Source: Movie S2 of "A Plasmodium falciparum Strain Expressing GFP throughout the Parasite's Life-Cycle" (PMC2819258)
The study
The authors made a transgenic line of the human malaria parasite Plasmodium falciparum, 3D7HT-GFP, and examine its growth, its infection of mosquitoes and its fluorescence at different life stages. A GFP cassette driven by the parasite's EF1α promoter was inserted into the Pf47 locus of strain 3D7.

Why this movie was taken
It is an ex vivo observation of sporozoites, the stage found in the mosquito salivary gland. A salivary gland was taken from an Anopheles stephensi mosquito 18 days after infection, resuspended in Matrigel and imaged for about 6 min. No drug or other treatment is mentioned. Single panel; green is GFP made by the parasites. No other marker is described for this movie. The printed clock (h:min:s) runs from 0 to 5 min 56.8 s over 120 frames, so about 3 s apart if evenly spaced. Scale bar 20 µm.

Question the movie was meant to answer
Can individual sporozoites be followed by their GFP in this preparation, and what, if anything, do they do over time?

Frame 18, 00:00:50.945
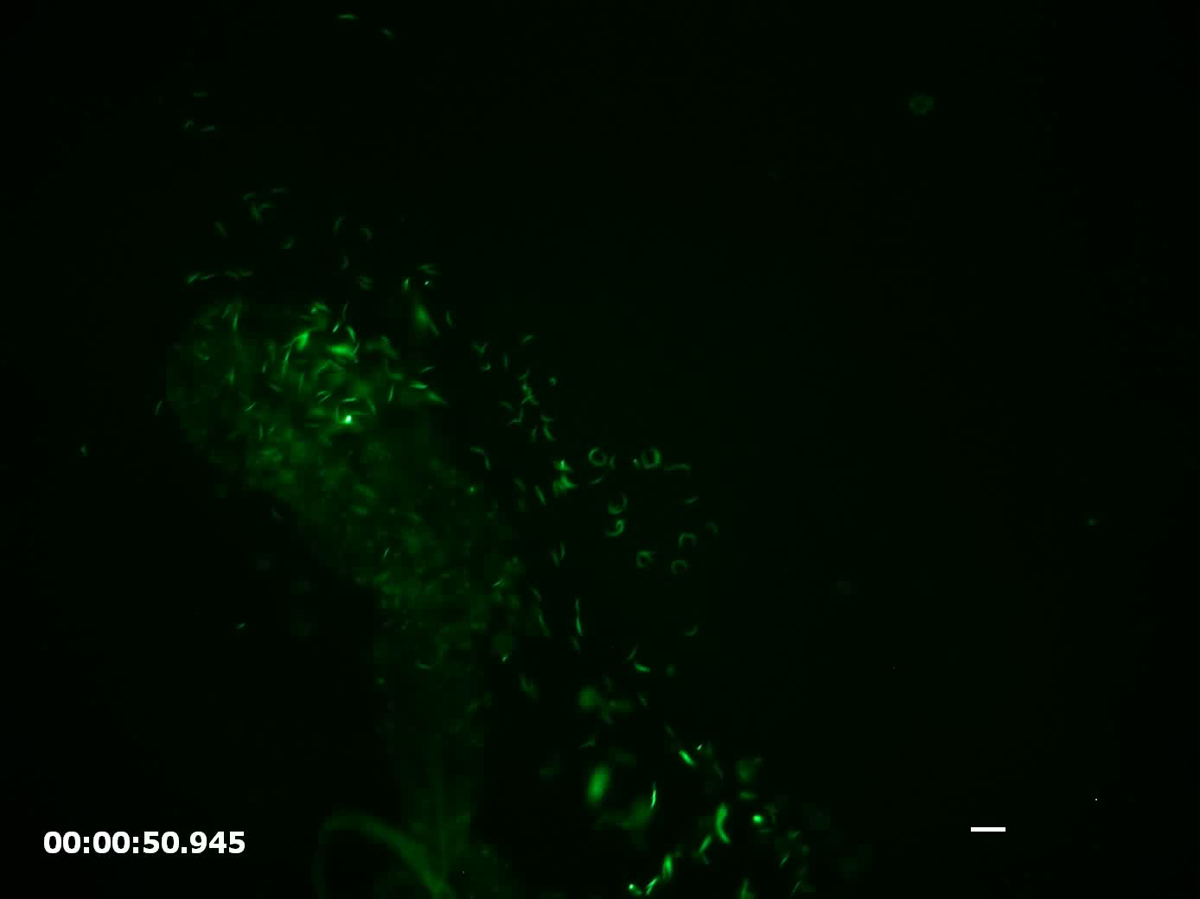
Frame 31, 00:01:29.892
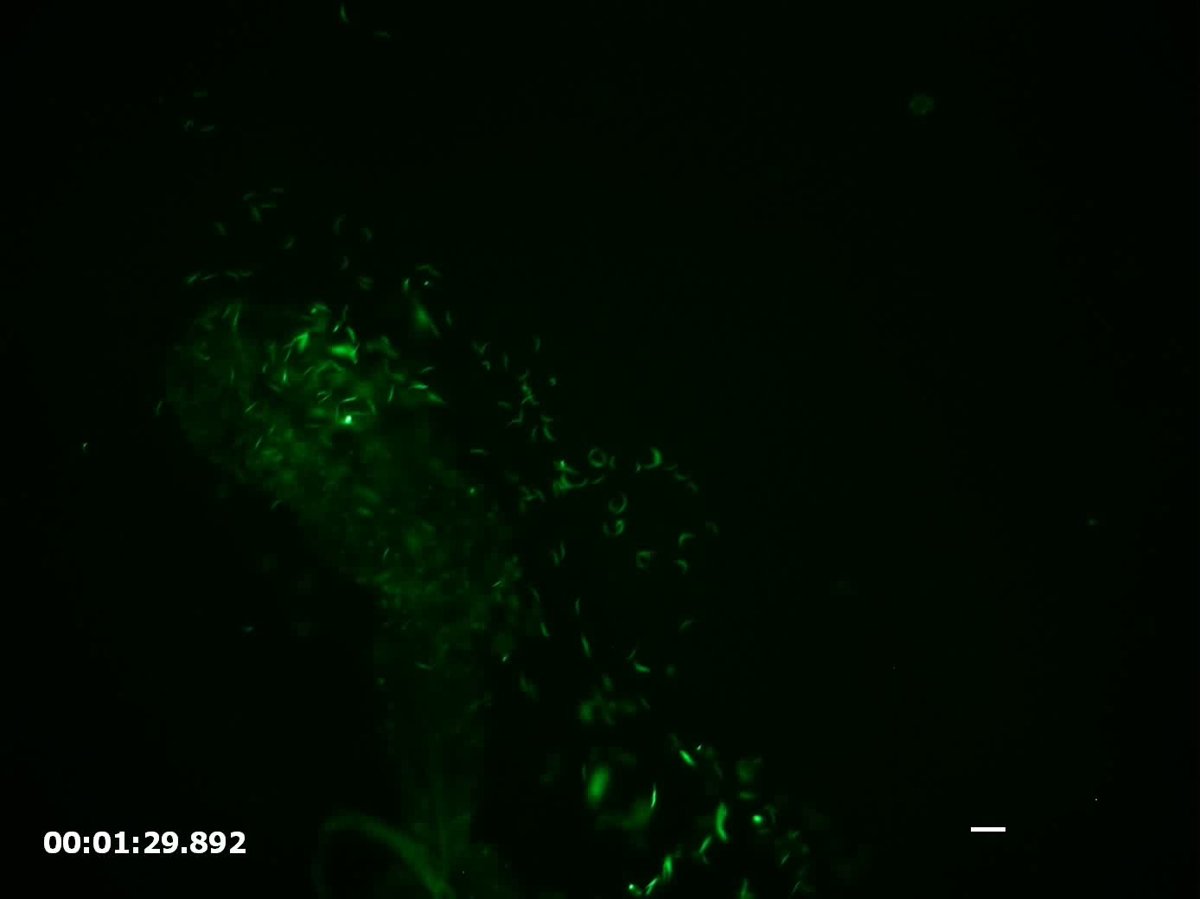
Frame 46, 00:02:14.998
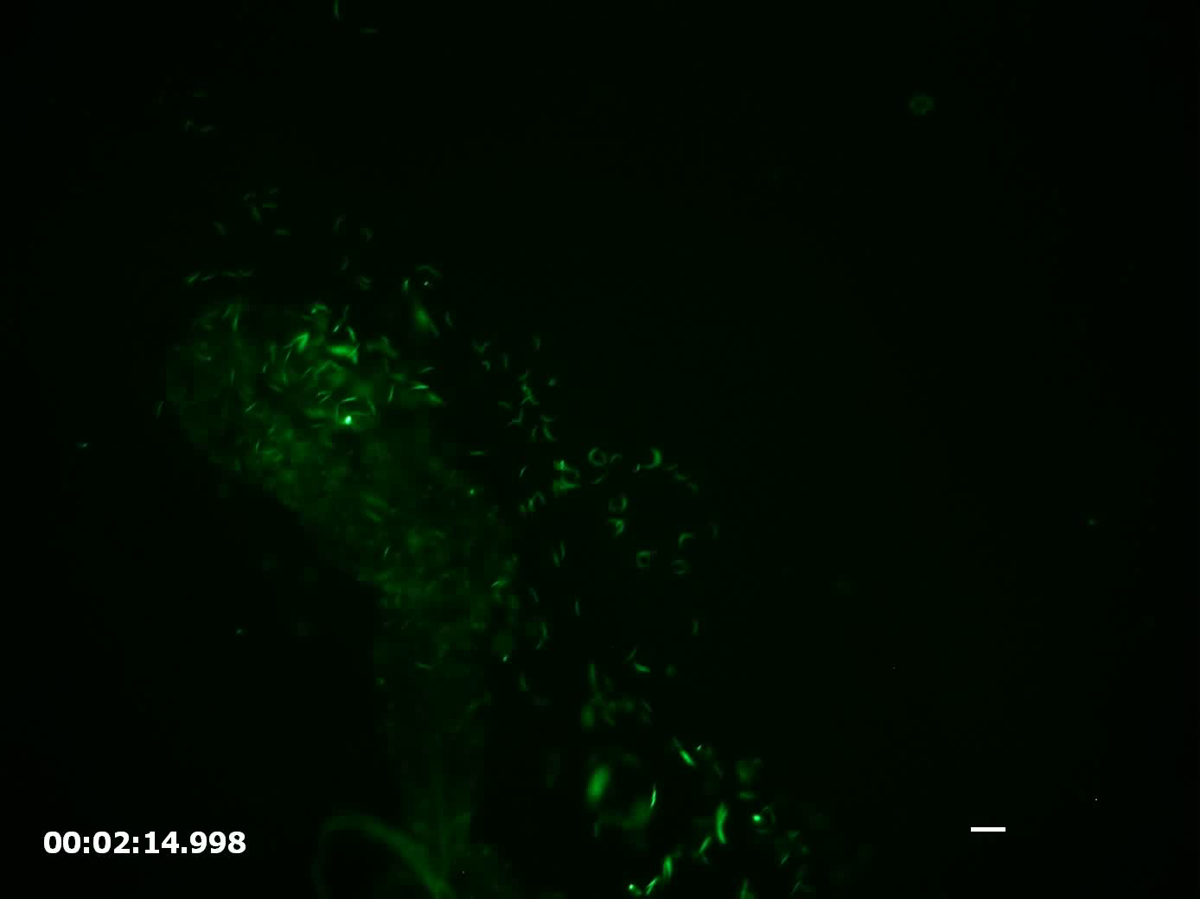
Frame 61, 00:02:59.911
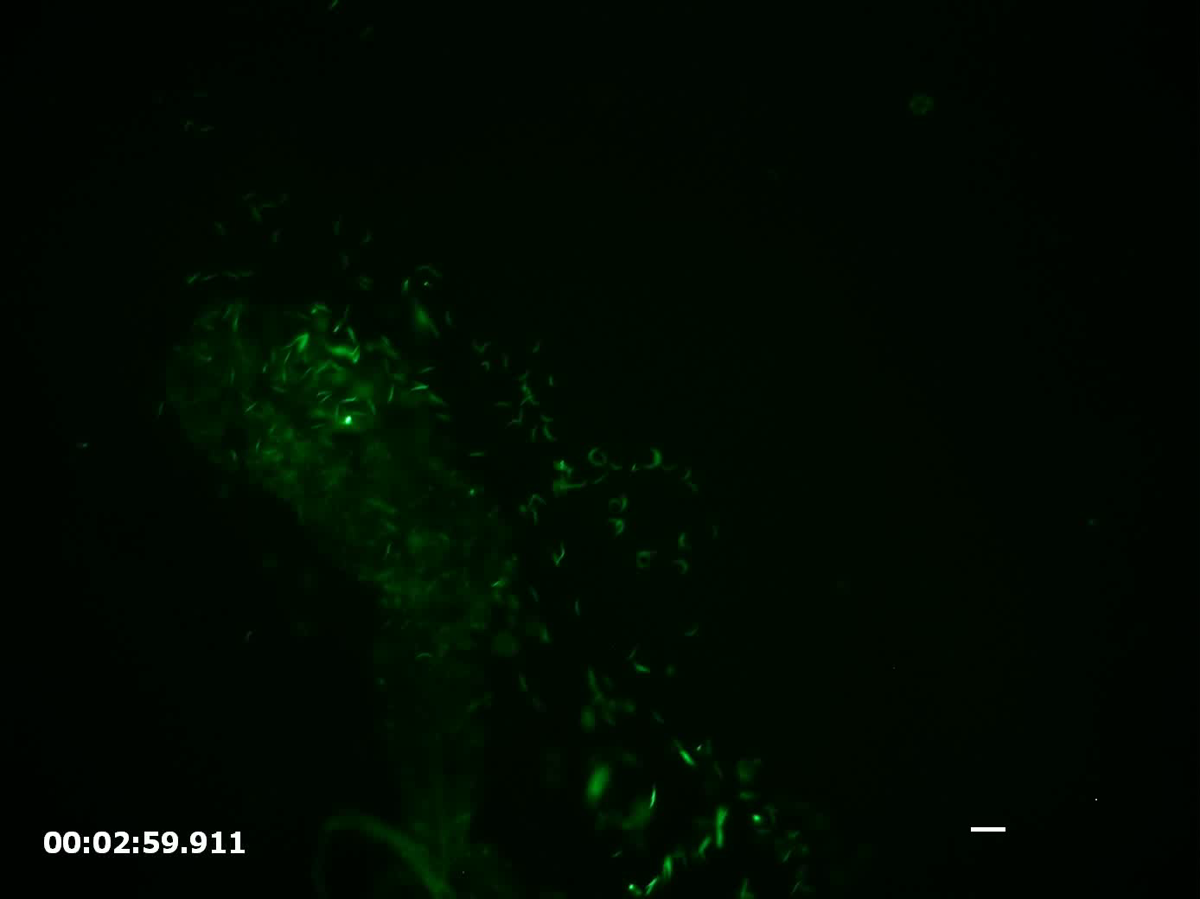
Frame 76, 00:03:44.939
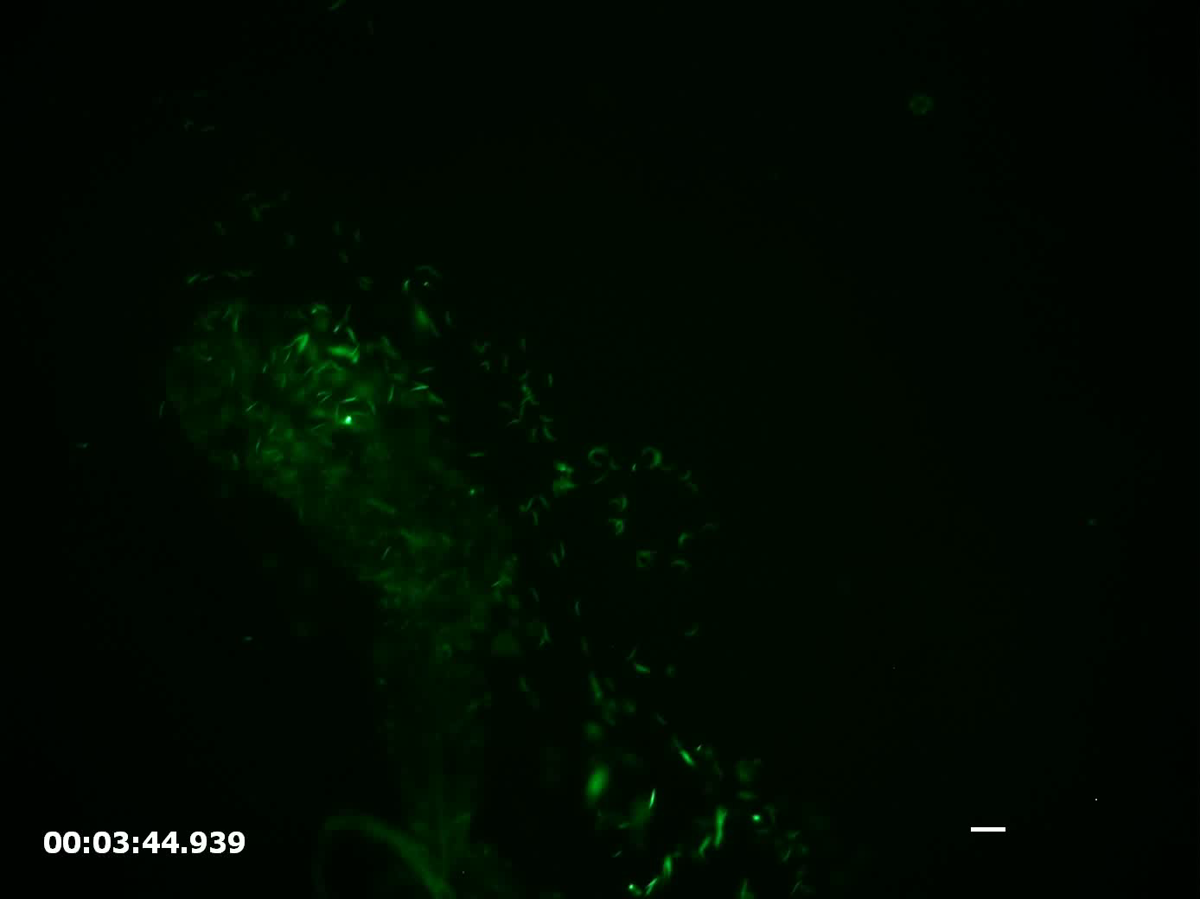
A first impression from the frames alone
Several sporozoites seem to share one track, bunching when parked and spreading when they glide, and they return to the same parking place. Seen: one loop switches repeatedly between ring and single crescent on a fixed spot. It thins to a crescent by 1:30, is a ring again by 2:15, and reopens and rebunches into the same crescent between about 4:50 and 5:05. My notes record little change in total GFP as it thins, and more GFP than in single-cell loops. Established: a curved sporozoite glides around its own arc, so co-gliders could share a circle. Inference: two or more parasites hold one circle and stop at the same arc. This points to a sticky patch, to deposited adhesive material, or to one stopped cell blocking those behind it. A single cell smeared by the exposure is less likely, because lone circling cells keep their length.

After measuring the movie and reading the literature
Two malaria parasites circle on one track
In one movie, a tiny circle is very probably shared by two malaria sporozoites: one usually stays parked while the other glides a lap and comes to rest over it again; whether the parked cell makes it stop is untested.

What cannot be settled comes first. No test here shows that one parasite stops another. Lone cells slow gradually before resting just as the mover does, and my trailing-edge measurement failed. Fitting two arcs does not count cells, since 14 of 15 single-cell frames also prefer two. I therefore withdraw the fixed spacing and leave any exchange of places as a suggestion.

What is seen is firmer. A curved sporozoite glides around its own arc, so a lone cell looks like a crescent running round a circle and pausing. The reported loop instead opens to a near-complete ring and closes to one crescent. When a lone cell leaves its resting place, 7-13% of the signal remains there (6 of 6 laps, 4 loops). In this loop 40-43% remains in 4 of 4 later laps, and in a second loop 65% in 2 of 2. Its arc is at least 230 degrees wide in 33 of 120 frames, against 1 of 480 single-loop frames. Ring GFP is 1.66 times the single-cell mean, short of double, and falls 14% when open. Two parasites fit this best.

The resident is probably alive. At frames 15-16, once, its site drops to 11% while a wide arc circles elsewhere. In the second loop the resident never leaves and may be an immobile cell.

The 'same parking place' is mostly explained by one cell never leaving. The remaining question is why the mover rests over it. Completed later laps end merged in 3 of 3 cases here and 2 of 2 in the second loop. Lone cells finish within 30 degrees of their start in 2 of 10 excursions but within 60 degrees in 6 of 10, so the chance of five merged stops runs from about 0.001 to 0.07 depending on the criterion, on loops chosen after the fact. A sticky patch, a partner effect and unrelated stops all remain open. Near-complete overlap argues against a simple block.

The source paper uses the movie only to show motility; its text passages and all three figures report no pairs. Its other movie has one ookinete. The nearest paper I opened describes stop-go circling, adhesion turnover and shed trails in P. berghei. What is left is a shared circle with stay-and-lap behaviour in one loop, probably two. Rotating sporozoite collectives are known to me only from memory, so I class this as a new case of a known kind. Two-colour parasites imaged ten times faster, in depth, would decide whether a resting partner stops the mover.

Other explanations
1. One cell smeared by exposure or compression: about 3%. Against: 6 of 6 single-cell laps leave at most 0.13; fast cells stay compact.
2. One glider plus an immobile cell, debris or trail: about 7% here, because the site empties once (1 of 1, f15-16); about 40% for loop (687,540.5), whose resident never leaves in 2 of 2 laps.
3. Sticky patch or local adhesion sets the stops: about 25%. For: lone cells in loops 4 and 11 re-use angles. Against: only 2 of 10 lone-cell excursions end within 30 deg of their start, though 6 of 10 within 60 deg.
4. Hard block by a stopped cell: about 5%. The pair later overlaps almost fully.
5. Independent cells on superposed tracks at different depths, stops unrelated: about 30%. Fitted radius differs, 5.0 px for the resident and 5.3-6.0 for the mover, and up to about 1.2 px in the second loop; this may be blocky compression or a real offset.
6. Rigid end-to-end pair: excluded, since one stays while the other laps, 4 of 4.
Rivals 3-5 concern the cause of stopping; 1-2 concern cell number.

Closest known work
Nearest opened: PMC12583564 (passages). P. berghei sporozoites circle through cycles of slow adhesion formation and fast movement, and shed TRAP in trails. Same: circular stop-go gliding. Left as new: two P. falciparum cells on one circle, one staying while the other laps, in 1 loop clearly and 1 more probably.
PMC12884444 (passages): circling at 1-2 um/s, attached and waving cells; no shared circle in the passages.
PMC3116815 (passages): circling cells deflected by pillars, not by other parasites.
PMC3406075 (passages): TRAP shedding and trails; no shared circle in the passages.
Search only, not opened: PMC3323635, PMC11631758, PMC4594146.
From memory, untested: rotating P. berghei sporozoite vortices and early accounts of cells following trails. My ten searches (13-15, 17-20, 22, 26, 27) did not retrieve them.

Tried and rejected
Smear and ghosting: rejected, 6 of 6 control laps and arc widths.
Two-arc fitting to count cells: rejected as a test, because 14 of 15 single-cell control frames also prefer two arcs. The fixed-width fit was often poorer than one broad arc. My earlier claim of a train at constant 120 deg spacing is withdrawn: frames 15, 17 and 18 do not favour two arcs.
Slowing at one body length as evidence of contact: withdrawn (lone cells slow too; trailing-edge test failed).
Brightness as identity: in the second loop the 'dimmer' mover integrates to 0.44-0.49 of the signal; identity across rests unresolved.
Whole-cluster bleach curve: unstable, not used.
Loops 1, 3 and 9: too crowded to count.

